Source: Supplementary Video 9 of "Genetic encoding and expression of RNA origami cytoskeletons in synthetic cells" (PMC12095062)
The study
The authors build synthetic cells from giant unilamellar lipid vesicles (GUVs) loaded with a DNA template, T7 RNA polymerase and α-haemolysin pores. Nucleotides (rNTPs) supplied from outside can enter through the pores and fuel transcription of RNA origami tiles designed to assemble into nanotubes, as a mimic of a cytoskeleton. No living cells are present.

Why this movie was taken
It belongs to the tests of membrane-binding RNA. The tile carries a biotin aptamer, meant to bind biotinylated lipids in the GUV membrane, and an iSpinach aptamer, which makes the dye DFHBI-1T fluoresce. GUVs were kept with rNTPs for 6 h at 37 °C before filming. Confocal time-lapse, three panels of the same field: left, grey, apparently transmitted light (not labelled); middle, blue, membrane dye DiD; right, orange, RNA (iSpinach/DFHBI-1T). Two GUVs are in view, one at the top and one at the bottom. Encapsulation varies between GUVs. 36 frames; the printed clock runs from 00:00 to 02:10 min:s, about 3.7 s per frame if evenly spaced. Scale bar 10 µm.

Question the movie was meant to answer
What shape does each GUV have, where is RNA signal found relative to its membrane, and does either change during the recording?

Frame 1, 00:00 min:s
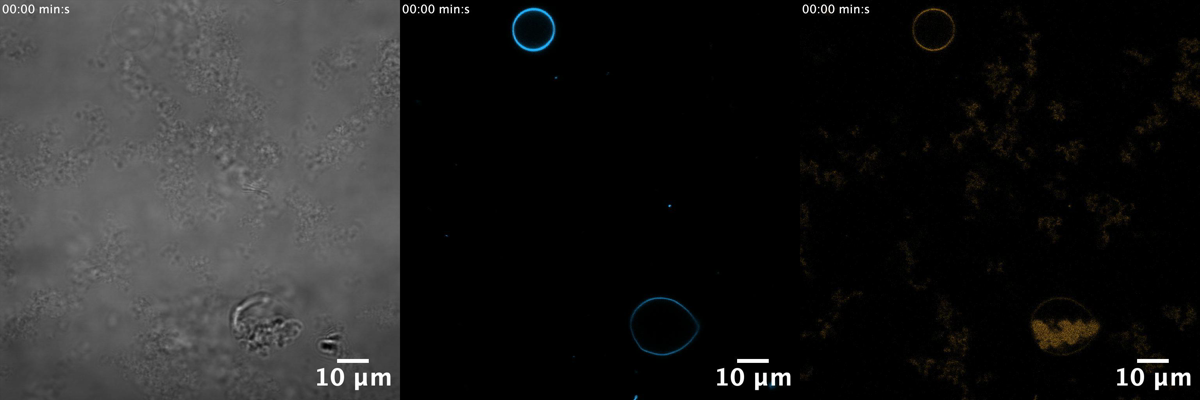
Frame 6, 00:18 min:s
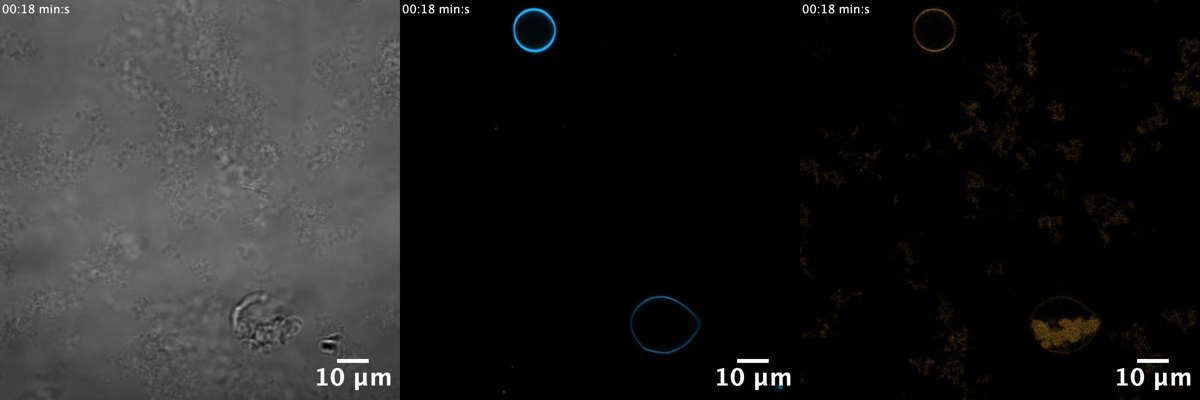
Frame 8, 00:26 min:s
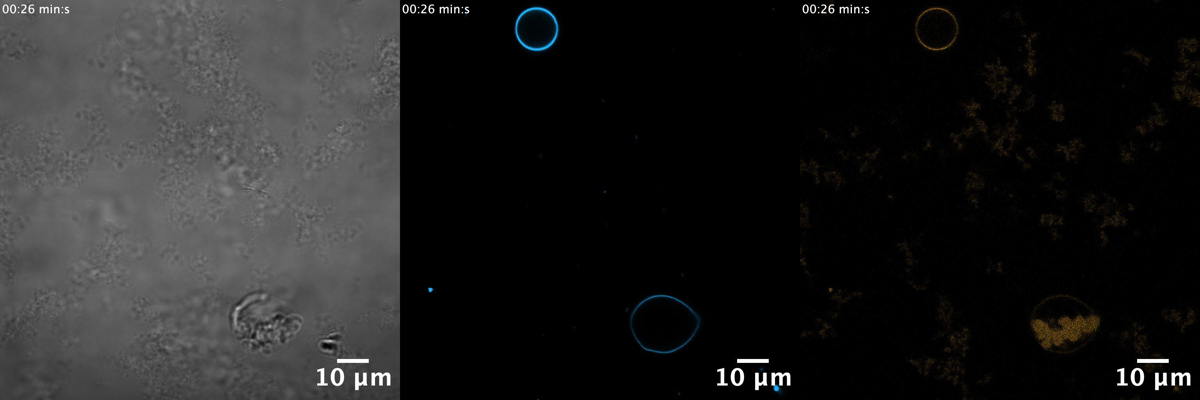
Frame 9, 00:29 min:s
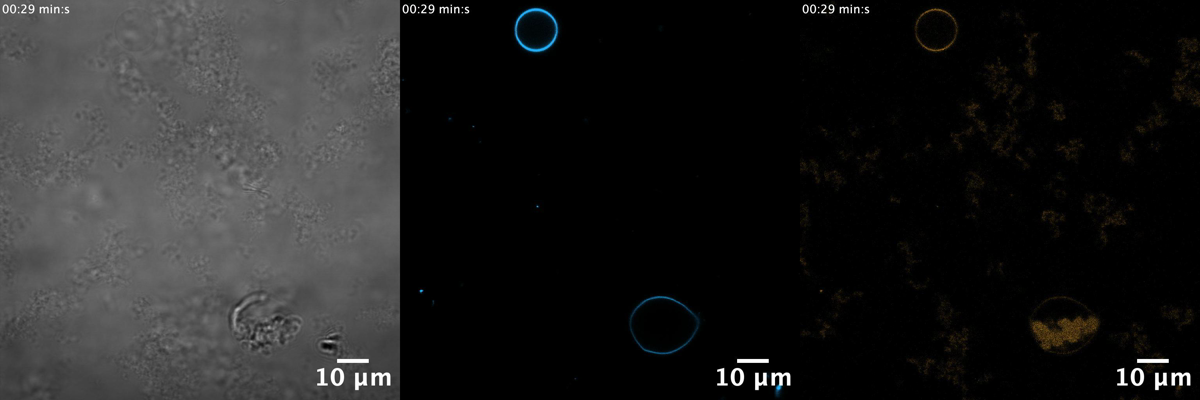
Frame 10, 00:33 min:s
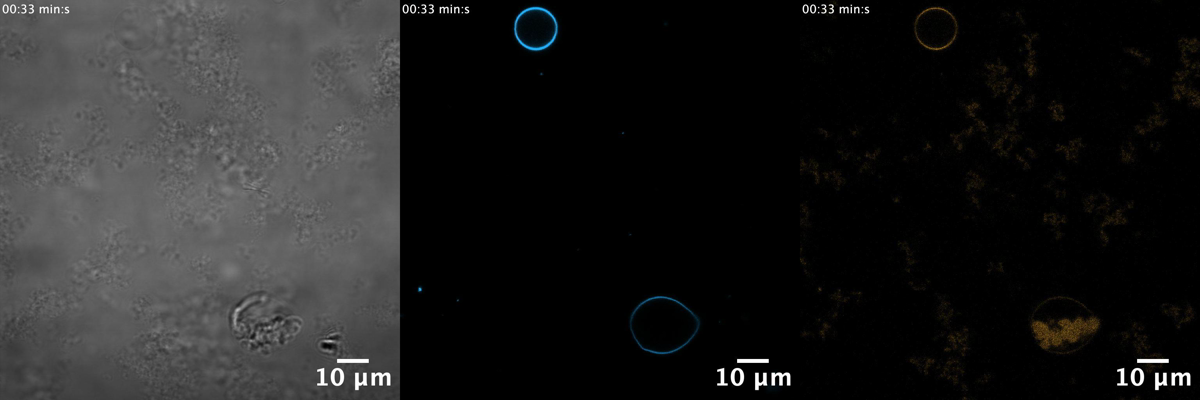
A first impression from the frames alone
The strongly refractile RNA mass may be a mineral-RNA composite rather than nanotubes alone. The lumenal mass is coarse, lumpy and strongly contrasted in transmitted light, and the iSpinach signal shows no filaments at this resolution. Transcription releases pyrophosphate, which is known to precipitate with magnesium and can co-precipitate nucleic acid in long reactions. A stiff mineral-RNA aggregate could give the same brightness, lumps and solid behaviour. This is a guess; densely packed nanotubes remain possible, and the background does not say whether pyrophosphatase was present.

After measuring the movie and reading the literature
Is the RNA lump part mineral? Untested
The glowing RNA lump inside one misshapen vesicle moves as a solid, strongly light-bending body, but nothing in the movies shows whether it contains mineral; tangled RNA nanotubes remain the likelier reading, although the listed recipe has no enzyme to prevent magnesium pyrophosphate from forming.

The test that would decide this finding is missing. No movie or paper section I read measures composition, adds pyrophosphatase, or challenges the mass with RNase or EDTA, and none can be done on these pixels. Whether the mass holds mineral is therefore open.

What is seen, in one vesicle: a lumpy RNA-positive body lies towards one side and reaches into the pointed end. It is not saturated, and keeps its outline in 12 of 12 listed frames over 2 min 10 s. Small rotations and shifts bring those frames onto frame 1 with correlation of at least 0.99. The coarse transmitted-light texture belongs to this body: both channels shift together at r=0.98, while a neighbouring object stays still. No filaments are resolved. The first reader's observation stands.

Composition does not follow. Per unit RNA signal the body is about as refractile as the clumps outside (0.25 against 0.23, my ratio), but that would miss a mineral present in both. Two measurements cut against a simple RNA-only picture: inside the mass, contrast barely follows RNA (Spearman 0.23 and 0.09), and 55% of strongly contrasted pixels outside are RNA-poor in the imaged plane. Transmitted light integrates depth, so out-of-plane RNA could explain both. Vesicle optics also add contrast.

Other movies lean towards RNA assembly. The same tile makes strands in 1 of 4 vesicles of Video 10 and clear lumps in 2 of 4, one of them this vesicle. iSpi nanotubes without biotin aptamer form branched networks and compact masses. Two other designs stay diffuse at 2-4 h, but time and yield are unmatched. None of the five movies has transmitted light.

The chemistry keeps the idea alive. The listed recipes have 6 mM magnesium and no pyrophosphatase, and the authors estimate 2.4-12 mM nucleotide incorporated over 12 h, releasing equal pyrophosphate. RNA and magnesium pyrophosphate form sponges at similar concentrations in 20 h rolling-circle transcription; DNA does so in droplets. Pores should let pyrophosphate escape, and incubation was 6 h. The rNTP-free controls cannot separate RNA from by-product.

I judge a nanotube/tile aggregate with little or no mineral likeliest (0.65), a substantial composite possible (0.2), and a non-specific RNA aggregate possible (0.15). The paper shows this body in Figs. S25-S26 as nanotubes and, in what I read, does not raise mineral. What remains is a fair control question about a known by-product, not a discovery. The simplest test is 6 h feeding with and without pyrophosphatase, viewed in transmitted light, then RNase and elemental analysis.

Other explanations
1. Substantial magnesium pyrophosphate-RNA composite (the reader's idea), about 0.2. For: no pyrophosphatase in the listed recipes, 6 mM Mg2+; keyword searches of text and supplement found no pyrophosphate; the authors estimate 2.4-12 mM rNTP incorporated in 12 h, which releases equal PPi (established stoichiometry); RNA-Mg2PPi sponges form in T7 reactions with 6 mM Mg2+ and 1-2 mM rNTP in 20 h; RNA-poor refractile pixels. Against: pores that pass rNTP should also let PPi out (inference); 6 h, not 12-20 h; no petals or crystals seen; TL per unit RNA no higher than outside, which does not exclude mineral in both places.
2. Non-specific aggregate or gel of misfolded tiles, neither nanotube nor mineral, about 0.15. For: similar-looking external clumps; no filaments resolved. Against: strands and branches formed by the same or related tiles.
3. Optics alone: rejected as sole cause, since TL and RNA co-move at r=0.98; vesicle optics do add contrast.

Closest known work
Nearest: PMC7866859 (opened, passages): T7 rolling-circle transcription makes Mg2PPi that precipitates with RNA into sponge/petal structures; same by-product, Mg2+ and similar rNTP; differs in circular template, 20 h, bulk. Left as new, if true: the same co-precipitate inside pore-fed GUVs, mixed with RNA origami; that is untested. PMC6189807 (opened, passages): droplets turn amplified DNA into about 1 um DNA-Mg-PPi particles; DNA and phi29, closed droplets. PMC10311840 (opened, passages): pyrophosphatase is used because PPi precipitates with Mg2+ in in vitro transcription. PMC11567899 (opened, passages): co-transcribed RNA nanostars form condensates or percolating networks, in synthetic cells too; no pyrophosphate match; supports an RNA-only reading. PMC11289419 (keyword search only): no match for pyrophosphate or precipitate. PMC3260666 was not available. Seven searches showed no mineral-RNA mass in rNTP-fed GUVs.

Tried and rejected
Saturation as cause of the featureless mass: rejected. Fixed pattern or optics alone as the TL texture: rejected by co-motion. RNA-poor refractile material: found outside (55% of strongly contrasted pixels) and hinted inside (weak TL-RNA rank correlation), but inconclusive because TL integrates depth. Excess refractility per RNA over the external clumps: none found, uncalibrated. Raw single-pixel RNA correlation of the mass was near zero (0.06-0.16) owing to shot noise and motion; smoothing plus registration gave at least 0.99, and part of that height comes from the large bright/dark outline. Lumen CVs for Videos 1, 3, 6 differ in pixel size, display and box, so they are not used.

